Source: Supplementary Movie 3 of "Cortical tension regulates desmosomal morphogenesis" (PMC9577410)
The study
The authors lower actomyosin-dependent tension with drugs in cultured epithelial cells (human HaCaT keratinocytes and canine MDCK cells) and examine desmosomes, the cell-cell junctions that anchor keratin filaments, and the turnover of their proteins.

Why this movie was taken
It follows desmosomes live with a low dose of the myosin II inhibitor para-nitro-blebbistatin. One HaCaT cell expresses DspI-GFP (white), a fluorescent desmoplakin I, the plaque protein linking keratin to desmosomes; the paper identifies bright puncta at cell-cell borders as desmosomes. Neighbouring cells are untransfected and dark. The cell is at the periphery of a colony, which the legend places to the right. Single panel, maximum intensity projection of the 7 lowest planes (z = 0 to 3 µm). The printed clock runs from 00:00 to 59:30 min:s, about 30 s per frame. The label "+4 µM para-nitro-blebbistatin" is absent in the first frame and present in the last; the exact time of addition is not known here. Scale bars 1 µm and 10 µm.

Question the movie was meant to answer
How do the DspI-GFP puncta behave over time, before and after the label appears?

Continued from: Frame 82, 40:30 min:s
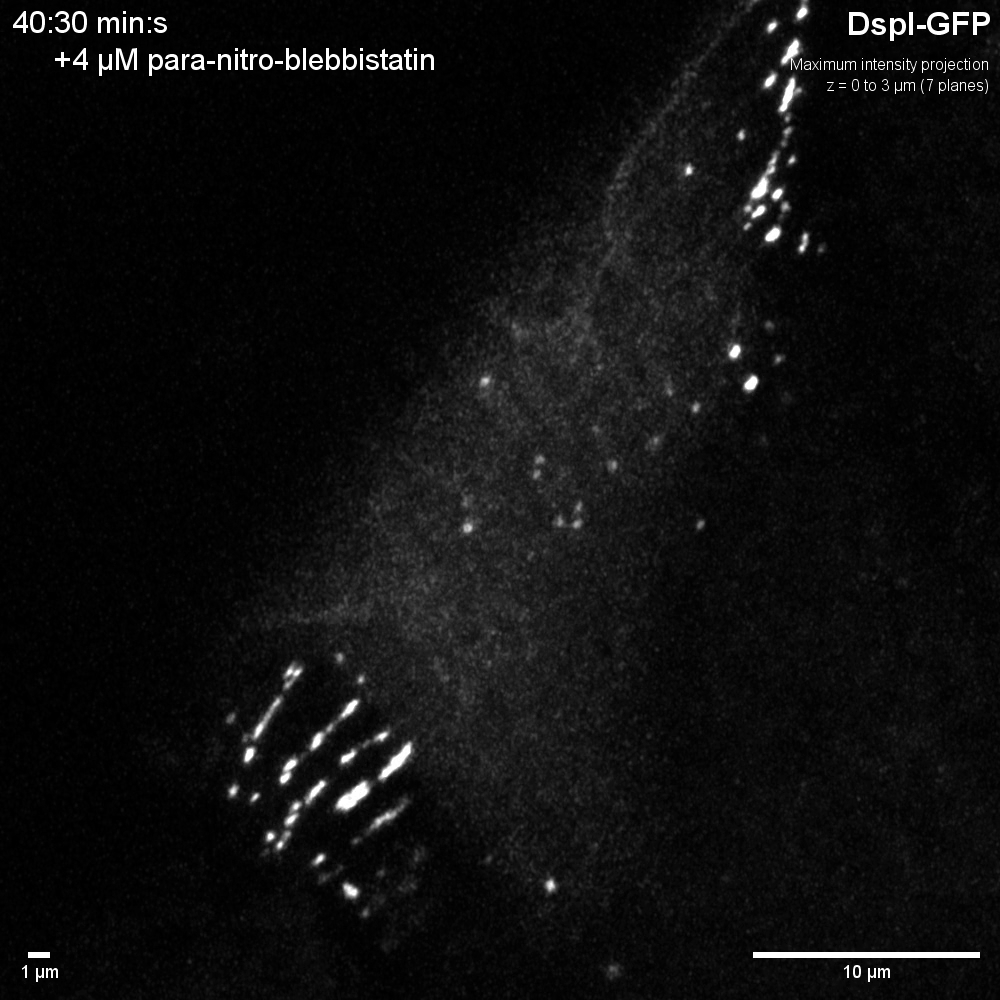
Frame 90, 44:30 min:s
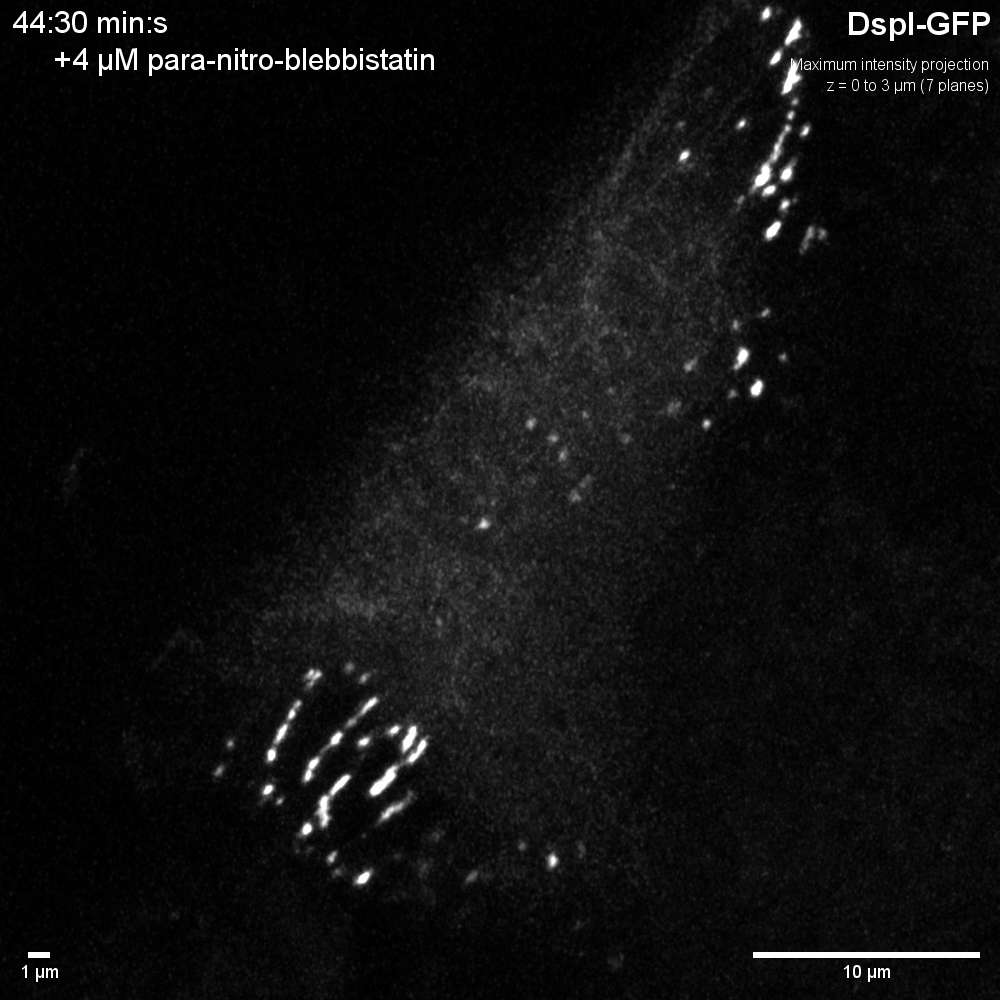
The cell keeps hauling its lower-left desmosomes toward the cell body 29 minutes after the drug label appeared, but their unions come apart selectively. Most rows advance 0.7 to 1.5 µm and stay nearly parallel, while the mid colony-side plaques shift only about 0.3 µm, so shared drift cannot account for it. Directed pull or flow persists under partial myosin inhibition.

The innermost bright plaque widens by about 42:30, then forks into two strands by 44:00. One stays in line with the rod behind it, and the other meets the neighbouring row, which curves toward it. Unequal pulling could have split the plaque, or two closely packed plaques became resolvable, so my earlier end-to-end streak was not a durable fusion. The thick rod from the earlier merger remains one piece, leaving it the stronger fusion candidate.

Dim DspI-GFP puncta appear along the lower border, newly assembled or entering the slab. Three cytoplasmic dots draw into a short streak that fades, perhaps particles gathering along a filament.

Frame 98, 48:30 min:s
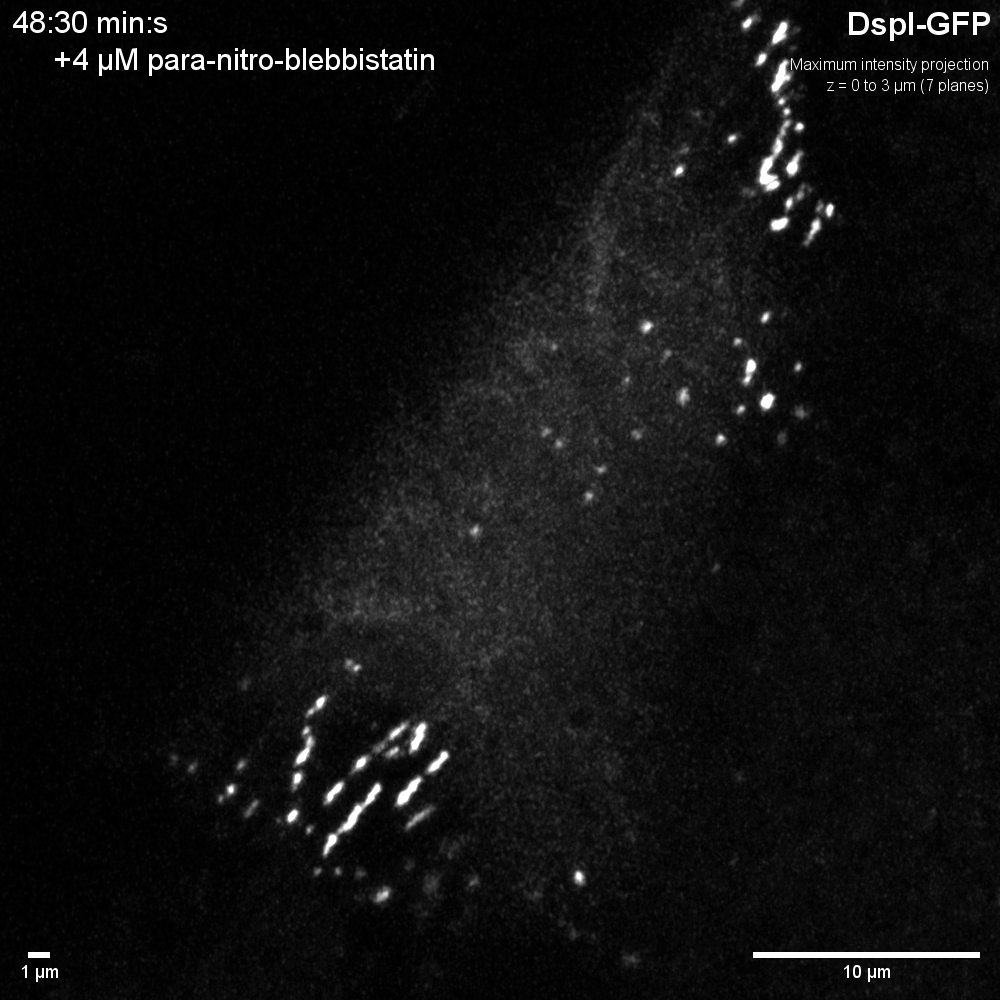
Thirty-three minutes after the drug label appeared, the cell is shifting its lower end toward the colony while its upper tip moves about 0.7 µm away from it. The lower-left rows and the lone bright punctum on the lower border move together by about 1.2 to 1.6 µm. This is therefore mostly a common displacement rather than further convergence, and the opposed ends look more like pivoting or shear than simple drift.

Within the moving group, the fork completes. One strand drifts apart from its partner and lines up with the thick rod, while the other joins the neighbouring row end to end. The kinked row straightens by 46:00, so its plaques still appear held along lines of tension.

A ruffle loops beyond the lower-left contacts around 46:00, and faint DspI-GFP dots later appear nearby, a plausible site of desmosome assembly. Dots beside the upper cluster brighten into short plaques, by recruiting desmoplakin or entering the slab. One plaque on the lower border dims.

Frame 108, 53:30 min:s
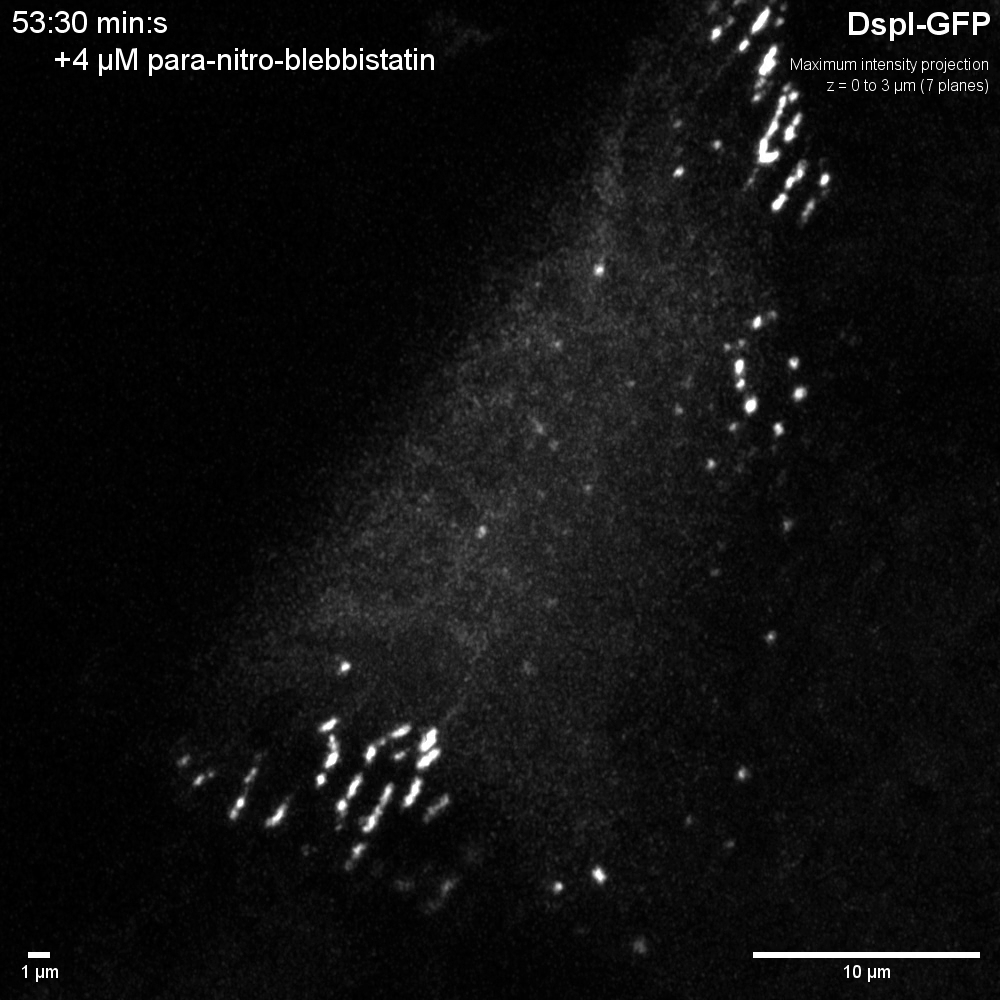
Thirty-eight minutes after the drug label appeared, the cell is compacting its lower-left desmosomes again. Outer rows move about 1 to 1.2 µm inward while the innermost end stays put or shifts slightly outward, so this is convergence rather than shared drift. Between 50:00 and 51:00 the outer arc buckles into a hook, and its lowest dot is probably left aligned with the next row. Unequal pull or local slack could bend it. The strands that forked apart now lie close together again, another reversible arrangement.

Dots outside the arc, near the earlier ruffle, become rods parallel to the existing rows, supporting this margin as a site of desmosome assembly and alignment. DspI-GFP puncta also brighten along the sparse lower colony-side border, either recruiting desmoplakin or entering the slab.

One cytoplasmic particle travels about 3.3 µm toward the upper free edge while others barely move, suggesting directed transport. Faint threads run from both end clusters into the cytoplasm, probably keratin bundles still under some tension.

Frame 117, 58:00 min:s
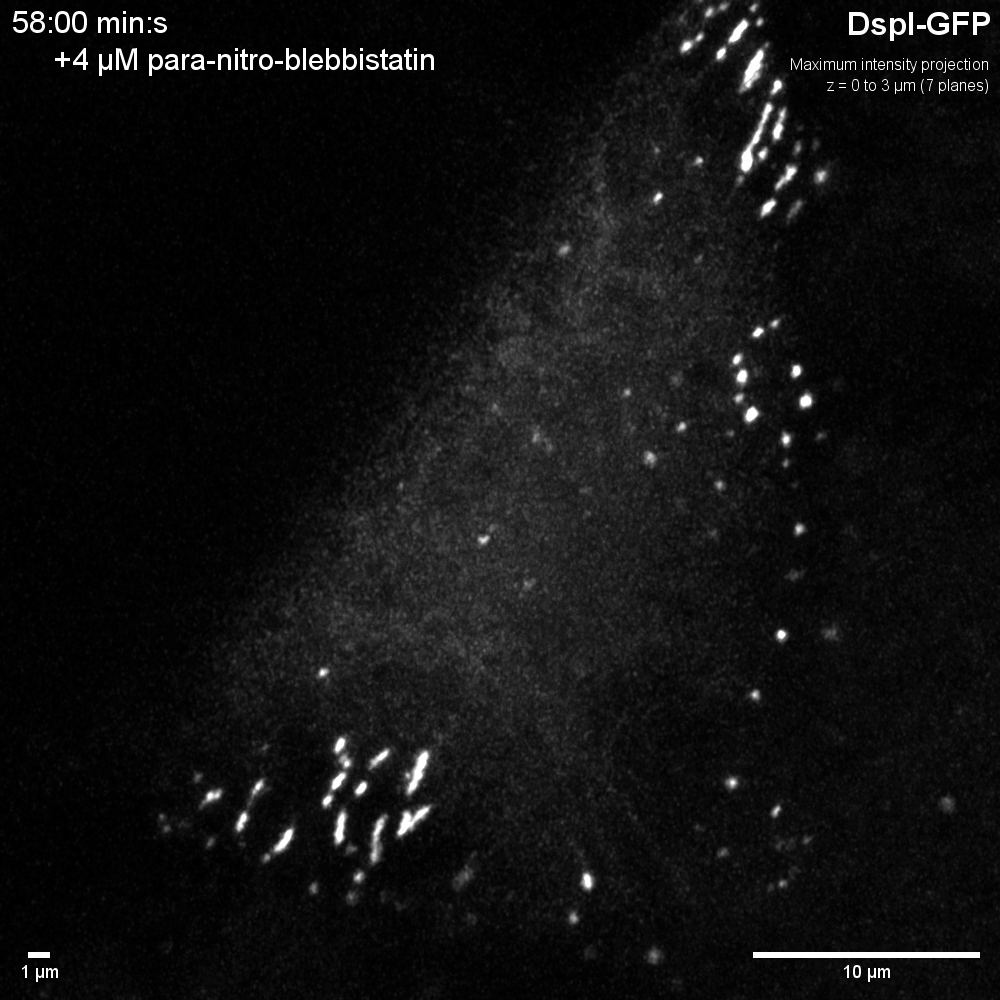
Forty-three minutes after the drug label appeared, the cell is still joining, parting and adding desmosomes. The lower-left group shifts about 1 µm away from the cell body, while a cytoplasmic dot moves only about 0.4 µm, so shared drift explains just part of it. The group also narrows by about 0.8 µm, suggesting continuing lateral pull or compression. Its two innermost plaques become one thick rod by about 56:00. Beside them, two rods meet at their lower ends and their V closes into one forked plaque by 58:00, possible fusion in progress. Meanwhile the hook straightens by 55:00, then breaks into dots, showing that its bend was reversible.

The young rods at the outer margin persist and brighten, strengthening the case for desmosome assembly there. Faint rods along the lower border sharpen near 55:00, then mostly fade, so not every candidate persists.

At the upper end, a bent plaque straightens into a long streak, consistent with persisting tension.

DspI-GFP puncta brighten along the sparse colony-side border, roughly doubling in number to form a beaded line where the border had been nearly bare. Desmoplakin recruitment is plausible, though the border could be settling back into the slab.

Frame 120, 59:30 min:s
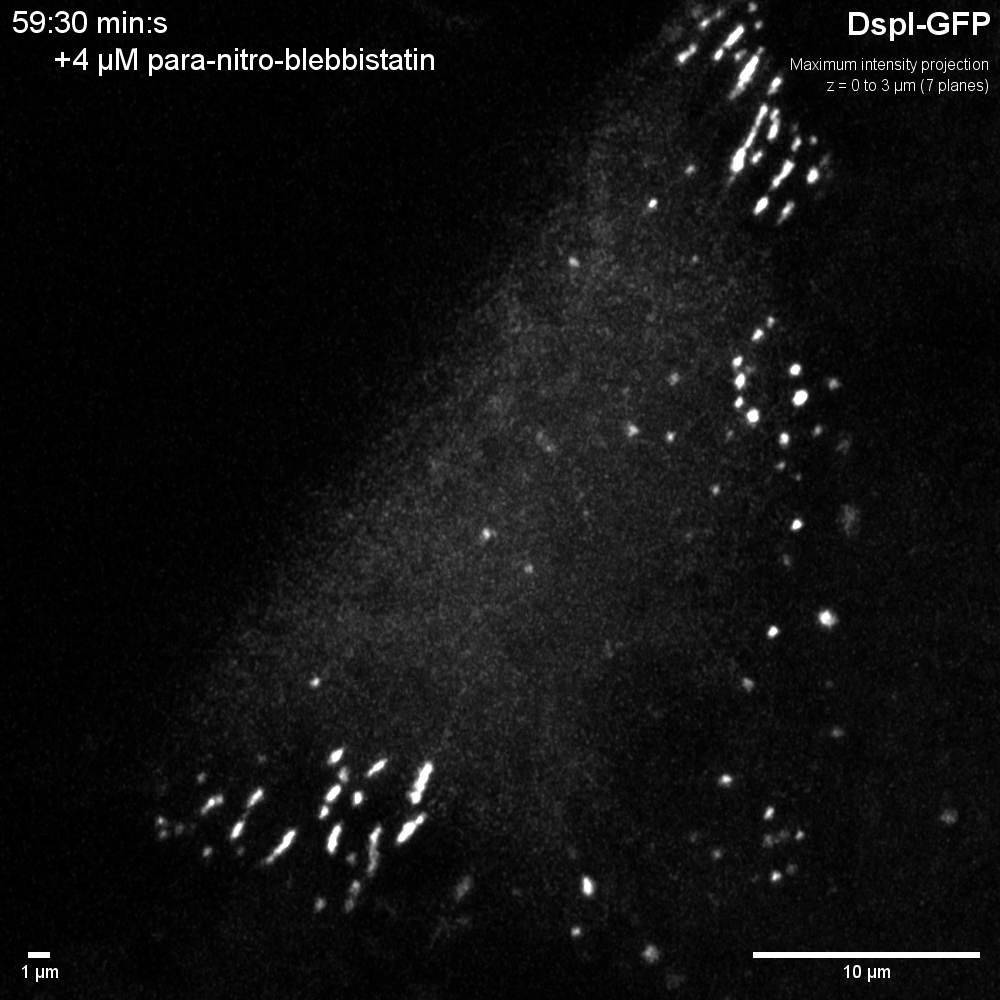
At the end of the recording, 44 minutes after the drug label appeared, the cell is still well supplied with desmosomes and is still moving them. Few of these can be followed back to the start: the colony-side line and the outer lower-left rods appeared late, so the population has largely been replaced. The lower-left rows shift only 0.3 to 0.5 µm away from the cell body, similar to a nearby cytoplasmic dot, so drift could explain much of this.

The forked plaque draws into a compact, still notched rod, its fork briefly clearer again at 59:00, so fusion remains unproven. The innermost thick rod stays joined.

A DspI-GFP punctum about 2.4 µm colony-side of the border brightens in each frame, and fainter ones emerge along that outer line. The cell may be recruiting desmoplakin in a thin overlap with its neighbour, although entry into the slab is possible.

Puncta thus appear, travel, cluster and disappear before and after 4 µM inhibitor, without an abrupt collapse or release. With one cell and no untreated control, subtler effects cannot be judged.

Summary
This HaCaT cell links its keratin to its neighbours through desmosomes, whose desmoplakin plaques are marked by DspI-GFP. They cluster at both ends of the colony contact, while the free edge has almost none. Before the drug label, the cell drew its colony-side border inward, with a brief reversal near 02:30, and that border lost nearly all its bright puncta, mostly between 07:30 and 12:00. New puncta meanwhile appeared at the upper tip from about 02:30 and at the outer lower-left margin, brightened, and lined up in parallel rows by about 08:00 to 11:30.

The label appeared at 15:00 with no sudden release, and rising haze in the untransfected neighbours suggests that the drug entered cells by about 18:00. New puncta kept appearing at the outer lower-left margin and maturing into rows. These rows flowed inward as before, at about 0.3 µm per minute. The upper desmosomes' descent, about 0.4 to 0.6 µm per minute from 06:00 to 15:00, nearly stopped after 21:00. Most joinings came apart, though two rods that touched near 30:30 became one by 40:30. From about 49:00 puncta lined the colony-side border again.

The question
DspI-GFP puncta appear, cluster, move inward, align, join and separate both before and after the label. The movie answers this descriptively: clustering of new puncta clearly continues in low-dose inhibitor. Compare the tip from 02:30 to 13:30 with the lower-left margin from 15:30 to 40:30, where faint dots become a solid row. Whether the drug changes rates cannot be settled with one cell, no vehicle control, no tension readout and a short, drifting baseline. The slowing at the upper end is compatible with myosin block, but plaques nearest the tip had already slowed by 12:00 to 15:00, and the lower-left flow did not slow. Dimming may be desmoplakin loss or exit from the 3 µm slab, and protein turnover cannot be read from puncta positions.

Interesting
First, the colony-side border emptied before the drug and refilled only in the last ten minutes. The emptying therefore cannot be a drug effect. Desmosome loss and re-assembly, or a border lifting out of the slab and settling back, could explain it. Both changes are clear, their cause is not. Full-depth imaging with labelled neighbours would test it, and a vehicle control would show whether refilling needs the drug.

Second, young puncta at the lower-left margin form parallel rows that lengthen, then break into shorter rods. Rows may follow keratin or actin bundles or membrane folds. In other work on HaCaT colonies, merging keratin filaments bring their desmosomes together (PMC7010626). I am confident of the alignment, not of the bundles. Imaging keratin and actin together with DspI-GFP, then laser-cutting one bundle, would show whether it holds a row.

Third, single cytoplasmic particles travel several micrometres while others barely move, for example about 3.3 µm between 48:30 and 53:30. They might be desmoplakin precursors or internalised plaques. Directed transport is plausible but tracks are few. Faster imaging, desmoglein and endosome markers, and microtubule depolymerisation would separate these.

